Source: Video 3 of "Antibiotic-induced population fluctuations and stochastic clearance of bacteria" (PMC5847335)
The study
The authors place single cells of antibiotic-susceptible, wild-type Escherichia coli (strain NCM3722) on LB agar with different antibiotics and follow each cell and its descendants by time-lapse microscopy. They compare no drug, bacteriostatic drugs (which suppress growth) and bactericidal drugs (classed as killing bacteria).

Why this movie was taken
It is the bactericidal example. The drug is cefsulodin at 0.8 × MIC, the MIC being the lowest concentration that gives no visible colonies on plates. Cells grew exponentially without drug, then were covered with a drug-containing LB agarose pad at 37 °C (time zero); setting up the imaging usually took 1–2 h after that. Single panel, phase contrast, 60× oil objective, no fluorescent marker: cells appear as dark rods on grey. Images are 15 min apart; each seems to be held for several video frames. No clock or scale bar is visible in the frames supplied.

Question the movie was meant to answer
What do individual cells and their descendants do over time at this drug concentration, and how do the micro-colonies from different starting cells compare?

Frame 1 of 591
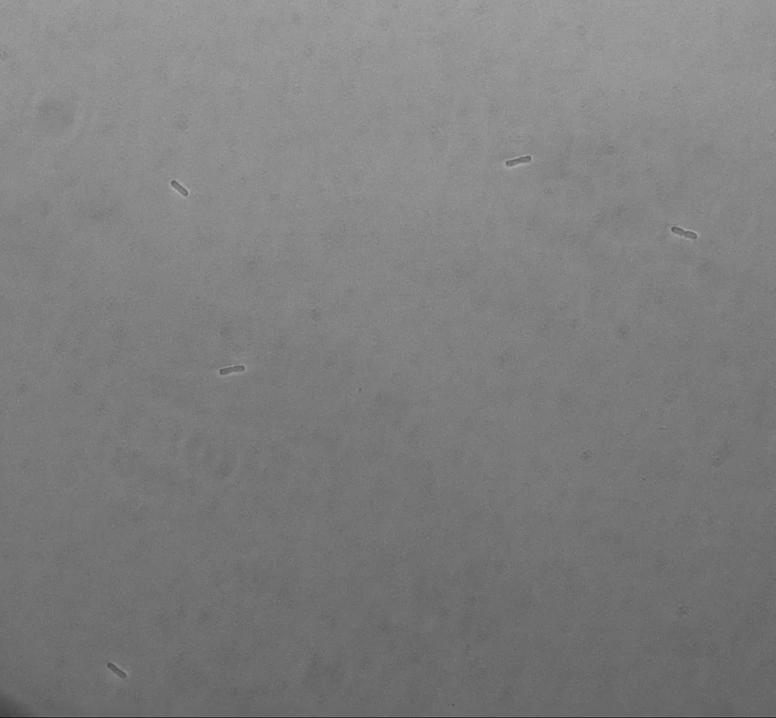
Each of these five *E. coli* cells is a founder whose fate, and that of its descendants, can be followed separately. A rod-shaped cell holds several atmospheres of turgor inside a thin peptidoglycan wall, and to grow it must cut old strands while synthases insert new ones; at midcell, the FtsZ-organised division machinery builds the septum. Cefsulodin, a β-lactam, mainly acylates PBP1a and PBP1b, two of the synthases that polymerise and cross-link that wall. In other work, blocking both lets wall cutting outrun repair, so growing cells bulge and burst. At 0.8 × MIC the two processes are probably close to balance, so whether a given cell divides or lyses may depend on small differences or on chance, and the movie can test that.

For now all five cells look intact: they are smooth, straight, phase-dark rods, which means they still hold dense cytoplasm, with no bulges and no pale ghosts. They are at different cell-cycle stages. Two are short, probably recently divided, while three are longer and pinched at midcell, most deeply the one farthest right, so septation had begun. Drug contact may already have lasted an hour or more, yet all are still single cells or undivided pairs; one still image cannot show whether they are growing.

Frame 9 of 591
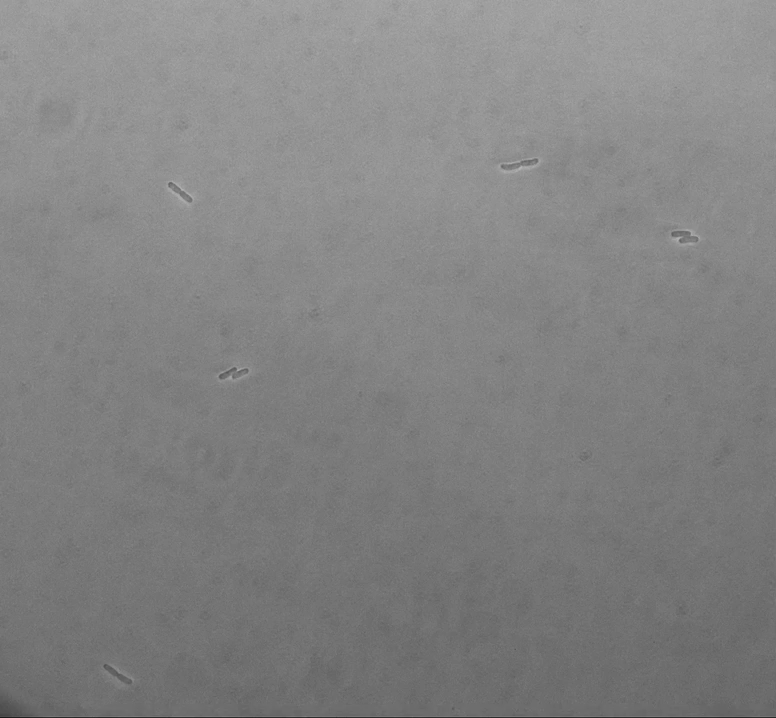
All five lineages are growing and going through the division cycle, so their remaining wall synthesis still keeps pace with wall cutting. In one 15-min step each founder or sister pair has added about 35–50% to its length, which means doubling in roughly 28 min, only a little slower than the 22 min or so of drug-free cells in the companion movie. The two short founders have elongated and begun pinching at midcell. The central-left and rightmost founders have split into daughters that slip alongside each other, probably as continued growth pushes against the confining agar. The top one is deeply constricted or just divided.

Division without filamentation suggests that PBP3, the septal cross-linking enzyme, remains active; cefsulodin is known to bind it weakly. PBP2–RodA probably sustains elongation. No cell has bulged or lysed. In other work *E. coli* below the MIC of the β-lactam ampicillin also grows at the untreated rate until growth slows abruptly (PMC12607625), so fast growth does not show that the drug is absent. That the founders are still only one or two cells after 1–2 h of setup probably reflects a lag after transfer or a quicker setup, since the drug-free founders also start as only two to four cells.

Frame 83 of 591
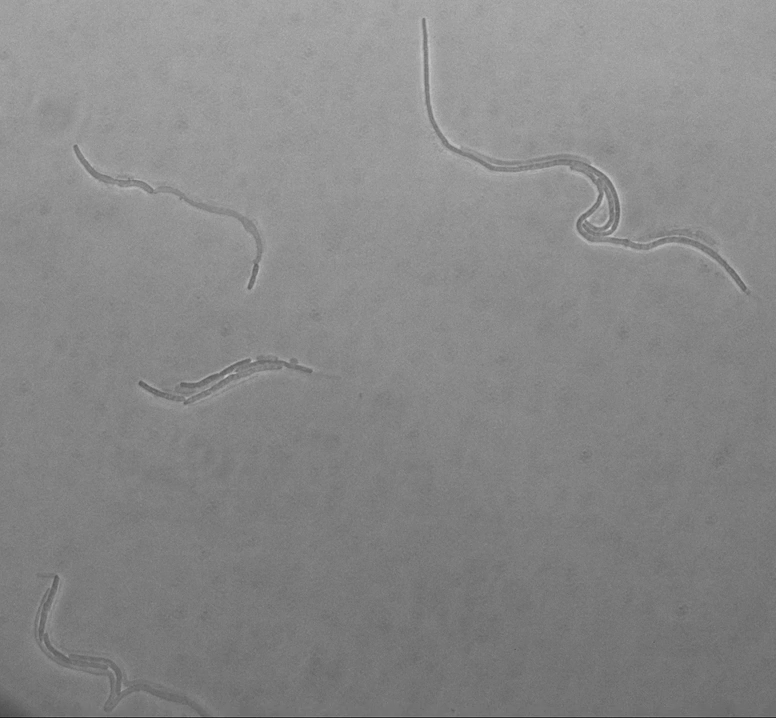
Most cells switch from dividing to filamenting, and the first of them lyse a little over 2 h into the movie. Each lineage went through another division or so, giving small bundles of sisters. After that the cells kept elongating with few new separations and became long, bent filaments that slid along one another; those of the two right-hand lineages have met and looped together. Lateral wall synthesis therefore continued while septation largely failed, so my earlier inference that PBP3 stays unaffected now looks doubtful. Partial PBP3 inhibition, loss of PBP1b from the septal machinery (preseptal wall synthesis needs PBP1A or PBP1B, PMC6269477), or SOS-induced SulA blocking FtsZ could each explain this.

Sisters in the upper-left and rightmost lineages pale within the same 15 min, and cells in the central-left and lower-left lineages follow over the next half hour. These cells have lost dense cytoplasm, probably through wall rupture. Some dark filament tips empty where they lie and leave a faint trace, along which a living sister of the rightmost lineage then grows.

The upper-left filament pales along most of its length, yet a short rod at its end has separated and stays dark. The upper-right lineage's long filament is also still dark, so close relatives differ in fate.

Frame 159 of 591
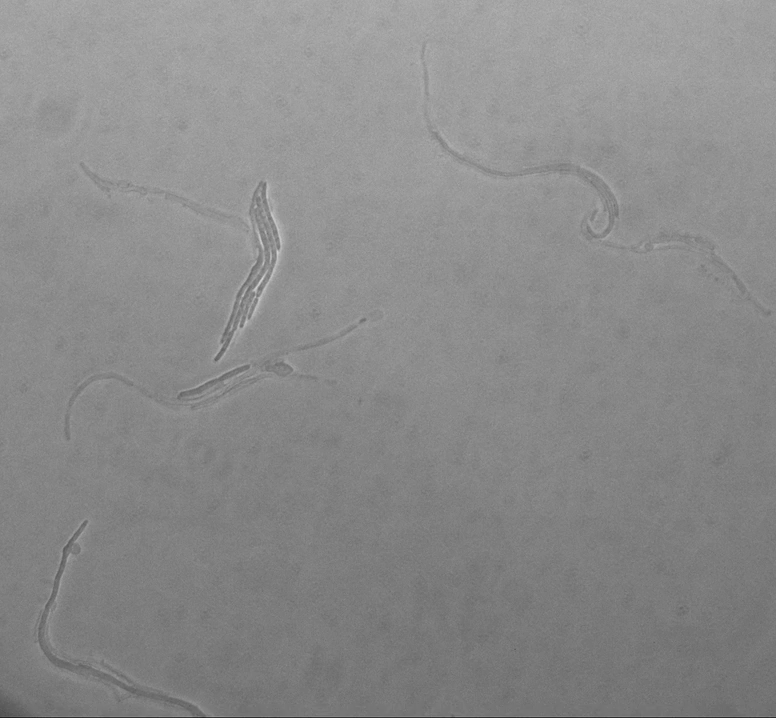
Death and birth now run side by side: most filaments lyse, while one short descendant founds a new micro-colony. In the upper-left lineage the long filament fades to a ghost, but the short rod at its end divides repeatedly into a bundle of roughly six or more dark rods, so septation still works in these cells. This line probably balances wall synthesis and cutting better than its dead sisters, perhaps through more free PBP1b or AmpC β-lactamase; a resistant mutant is possible but less likely.

Both right-hand lineages are now pale throughout, including the filament that had lasted longest. The central-left filament lengthened rapidly at both ends, then lost its dense cytoplasm within a single 15-min step, as expected of wall failure. Beside it, a dark septated rod survives with almost no elongation; slow growth is known to protect against β-lactams. A bulge marks its dying neighbours, and another sits near the tip of the lower-left filament, which is still mostly dark, probably where the weakened wall yielded to turgor.

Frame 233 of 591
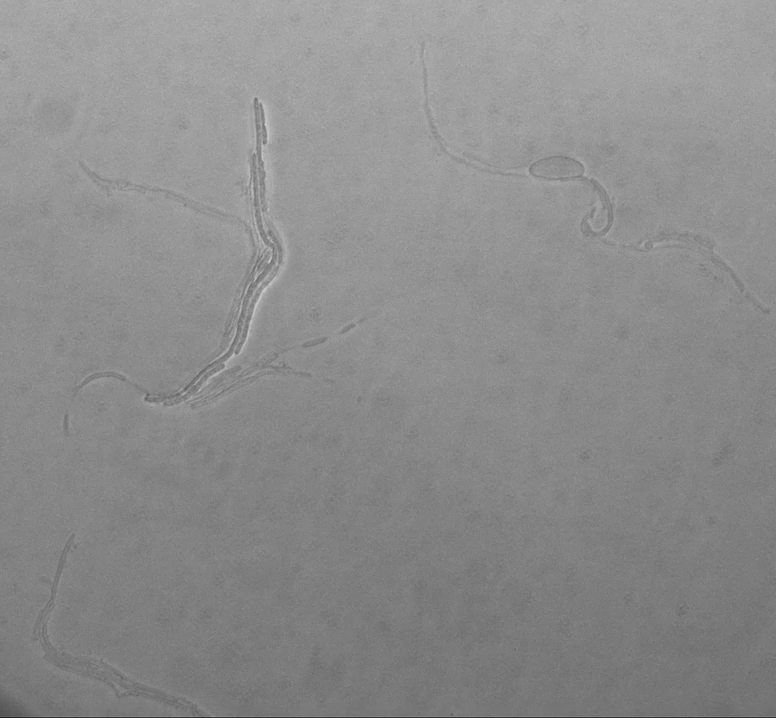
The surviving lineage now runs a local race between birth and death: many cells in the upper-left micro-colony lose their dense cytoplasm, leaving a few dark rods at its two ends. Those survivors elongate and divide, repopulating the bundle alongside the ghosts and pushing into the central-left group. Close relatives thus meet opposite fates, so tolerance is not reliably inherited; this weakens the resistant-mutant idea and favours chance or short-lived differences in wall repair.

Every other lineage looks dead. The slow central-left rod I credited with protection also pales, so slow growth at most delayed its death. Its neighbour's bulge vanishes, probably by bursting, and the ghosts' cytoplasm shrinks into short plugs that do not grow. The lower-left filament fades too.

The upper-right filament corrects my reading of paleness as rupture: one stretch swells gradually into a large oval, so a sealed membrane probably remained there, taking up water where the wall had failed.

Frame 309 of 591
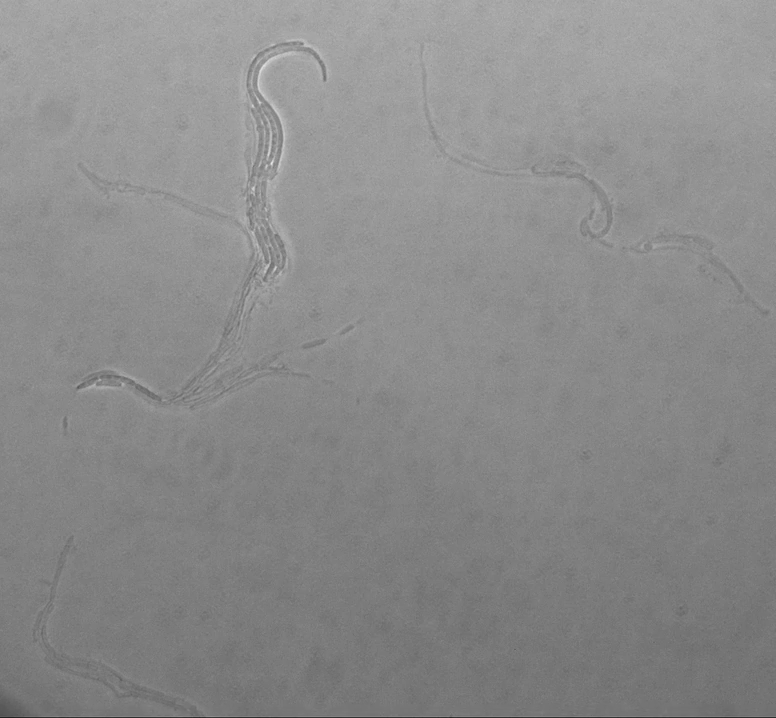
The surviving lineage nearly collapses, then regrows from a few cells, so birth and death come in bursts rather than at a steady balance. First its cells elongate strongly: they push the upper tip outward and advance over the central-left lineage's ghosts along the old arc, while one filament between them buckles into a hairpin, as expected when growth is blocked at both ends. Then, within about half an hour, the hairpin and most of the lower bundle lose their cytoplasm and leave a fan of ghosts; the upper tip pales too. One lower filament swells into a round bulge at its end while still dark, and 15 min later it is a ghost, so turgor probably forced the membrane out through a hole in the wall before it burst. In other work on β-lactams, bulging, swelling and then lysis follow the same order (PMC8372035). Close relatives dying together suggests a shared, transient weakness, perhaps because filaments expose more wall to failure.

A few dark rods survive at the bend, above it and on the arc. They regrow slowly at first, then those in the upper group divide into a bundle of parallel rods; the arc group expands less.

The upper-right oval collapses within 15 min, which supports a sealed, swollen membrane that finally burst. No other lineage recovers.

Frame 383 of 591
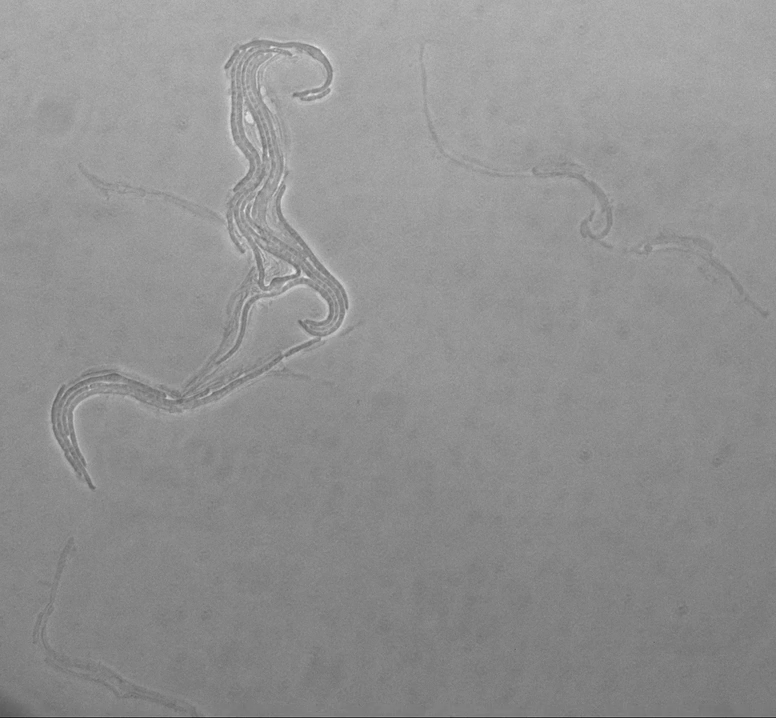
The surviving lineage goes through another round of elongation, partial lysis and regrowth, but this time birth clearly outpaces death and it ends several times larger than at the start. First its rods elongate in both groups, buckling into tight curves at the bend. Then the curved cells there and part of the upper arc pale, as does a cell growing out along the old fan of ghosts. About an hour later a long filament in the upper bundle bulges along its side and empties, leaving a ghost. Short dark rods beside the bend survive, as do other long filaments above it, so filament length alone does not decide who dies, which weakens my earlier suggestion.

Survivors then elongate rapidly: the bend sends out a hooked bundle, the upper tip is repopulated, and the lower arc group, slower before, thickens and extends both ways until it almost meets the hook.

Milder losses could be chance, since more cells make extinction less likely. Drug decay, β-lactamase released by lysed cells, or heritable adaptation are also possible; the movie cannot separate them. The other lineages remain ghosts, so any local drug loss has not revived them.

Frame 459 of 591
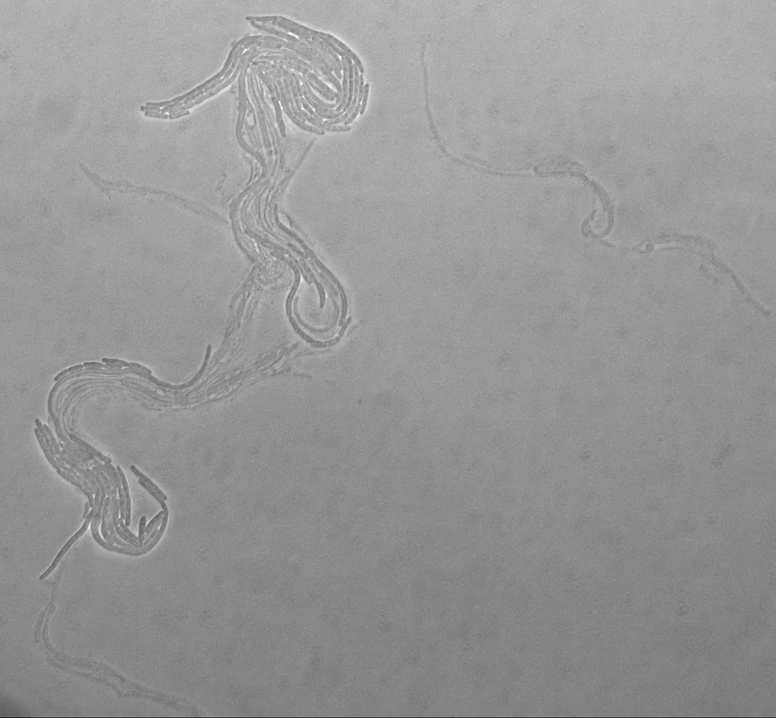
The surviving lineage goes through a fourth wave of heavy loss and regrowth, and becomes three growing groups joined by dead cells. The curved cells around the bend and the strand reaching into the old fan lose their cytoplasm first, then most of the upper bundle. One long filament running through the ghosts outlasts its neighbours, then pales too. Later, inner filaments of the lower arc fade while rods along its outer edge stay dark. For about two hours birth and death roughly cancel, so the total of dark cells hardly changes.

Meanwhile short rods at the upper tip divide slowly at first, then quickly into a swirl of cells with clear gaps between their ends, so septation is being completed. The lower tip also multiplies and folds back on itself, while the loop regrows less.

Continuing lysis argues against general drug decay. β-lactamase released by dead cells should protect their closest neighbours, yet many of those die, which weakens that idea. Inherited tolerance in the tip groups, mechanical stress inside the bundles, or chance remain possible. The other lineages stay dead.

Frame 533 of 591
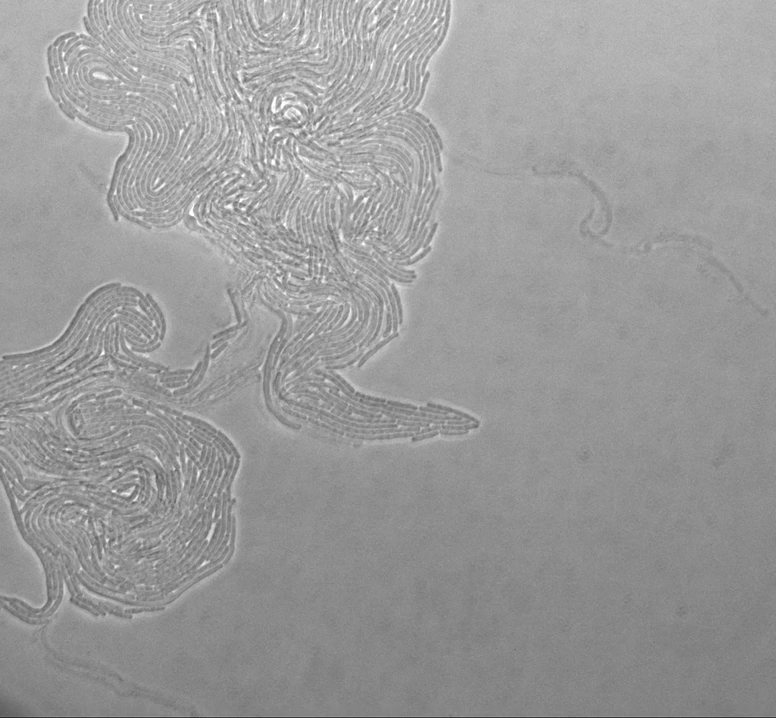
The surviving lineage escapes the cycle of collapse and regrowth: birth now far exceeds death, and all three groups expand. Death thins out rather than stopping at once: early on, a filament that had grown out beside the lower-left ghost and cells along the outer curve of the lower group pale, but no group loses most of its cells again. Chains of rods with clear gaps show septation keeping pace with elongation. The loop closes into a thick bundle that pushes out a tapering tip, the upper group spreads beyond the field and merges with it, and the lower group folds into swirls as growth buckles its packed rows. Cells also multiply through the old neck, where rods crossing over ghosts probably form a second layer. In the upper group, cells close around an enclosed gap and turn it into a bright whorl.

Larger numbers make chance extinction unlikely, but they alone should not so reduce lysis per cell. Because the groups recover together, including the lagging loop, inherited tolerance confined to the tips now looks weaker. Late drug decay or collective β-lactamase activity, which I discounted earlier, becomes plausible again; adaptation shared across the lineage also fits. The visible sheet doubles in area only about every 55 min, against about 22 min without drug, so the drug may still be acting, although piling up, hidden lysis, exhausted medium and cells leaving the field would also slow it. The other four lineages remain dead, so similar founders reached opposite outcomes.

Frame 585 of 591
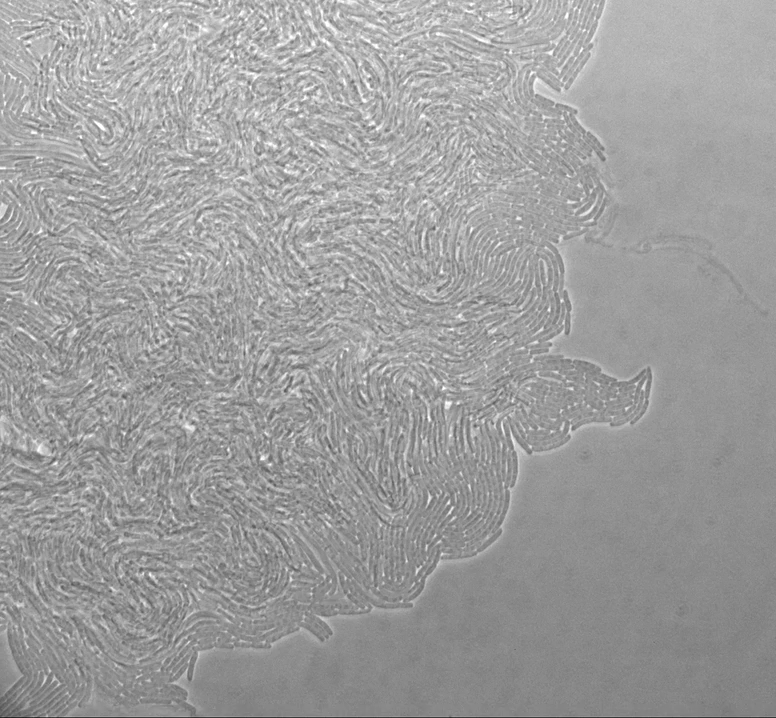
The surviving lineage has now established itself as a colony: its three groups fuse into one continuous sheet, with no new ghosts along the edge, where single cells can still be followed. Cells first fill the pocket and the ghost-lined neck between groups. As growth continues, the tapering strand buckles into tight folds that thicken and merge, while its chained tip broadens late on. Short rods with clear gaps show that septation keeps up with elongation.

Inside, blurred, crossing rods support my earlier guess of a second layer, probably because cells squeezed sideways escape upward; this overlap could hide some lysis. Rods at the margin stay in a single layer.

The colony overruns the rest of its own founder's ghost and parts of the lower-left and right-hand ones, none of which revives. One founder in five thus produced a colony despite repeated near-collapse, consistent with a chance-driven birth–death process in which small populations are easily lost. Why death became so rare remains open: drug loss, collective protection or adaptation are all possible.

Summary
Cefsulodin blocks mainly PBP1a and PBP1b, so each *E. coli* cell survives only while its remaining wall synthesis keeps pace with wall cutting. Each image is held for 7.5 video frames, so the 79 images, 15 min apart, span about 19.5 h.

Five intact founders (frame 1) grew and divided (frame 9), doubling in about 28 min. Most descendants then formed filaments, and the first cells lysed in two lineages at once, about 2.25 h in (frame 68). By frame 159 (5.25 h) the right-hand lineages had lost their dense cytoplasm, and by frame 233 (7.75 h) four lineages looked dead. In the upper-left lineage, a short, still-dividing rod left at the end of a dying filament founded a micro-colony, which passed through four waves of lysis and regrowth between about frames 173 and 435. From frame 459 (15.25 h) deaths thinned out and birth far outpaced them, and by frame 585 (19.5 h) three groups had fused into a colony, partly in two layers. Survivors ended as short, regularly dividing rods.

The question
The movie answers the question clearly in description, but only partly in mechanism. Individual cells grow, divide, filament or lyse, and close relatives often meet different fates (frames 83–309). Micro-colonies from similar founders diverge completely: one colony forms while the other lineages leave ghosts (frames 1, 309, 585). The companion movies show no such divergence: both drug-free founder groups and all four chloramphenicol founders grow into colonies of short rods without evident ghosts. Without drug most of the field is covered in under 4 h. Repeated near-collapse (frames 188, 270, 338, 428) fits a chance-driven birth–death process, in which small populations are easily lost.

Five founders cannot give an extinction probability. The lower-arc group lies where the central-left lineage died, but consecutive images show the upper-left lineage's tip advancing onto that arc (frames 233–255), so a hidden central-left survivor is unlikely. Inherited differences are not excluded.

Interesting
First, lysis comes in clusters of neighbouring sisters (frames 173–435). They may share a weakness, such as low PBP1b or synchronised growth, or strain each other by buckling. I am moderately sure of the clustering, unsure of its cause. Compare death times with kinship and position, with labelled PBP1b, in straight microfluidic channels and on agar.

Second, lysis becomes rare between about frames 465 and 510, as cells again divide as short rods. Drug decay, AmpC released or accumulated by the group, or adaptation could explain this. Yet the sheet still doubles in area only about every 55 min, against about 22 min without drug. Growth may therefore still be restrained by the drug, though exhausted medium, a second layer, hidden lysis and cells leaving the field could contribute. I am fairly sure of the fall at the visible edge, less so inside. Replate colony cells on fresh drug, sequence them, place naïve cells on the aged pad and repeat with an *ampC* deletion.

Third, wall failure takes visibly different courses. Some still-dark filaments bulge and are ghosts 15–30 min later (frames 263–270, 353–368), whereas a stretch of the already pale upper-right filament swells slowly into an oval over more than half an hour and then collapses within 15 min (frames 203–248). Some pale cells probably keep a sealed membrane after wall failure. I am moderately sure. Test with propidium iodide, a membrane-potential dye and osmotic support.

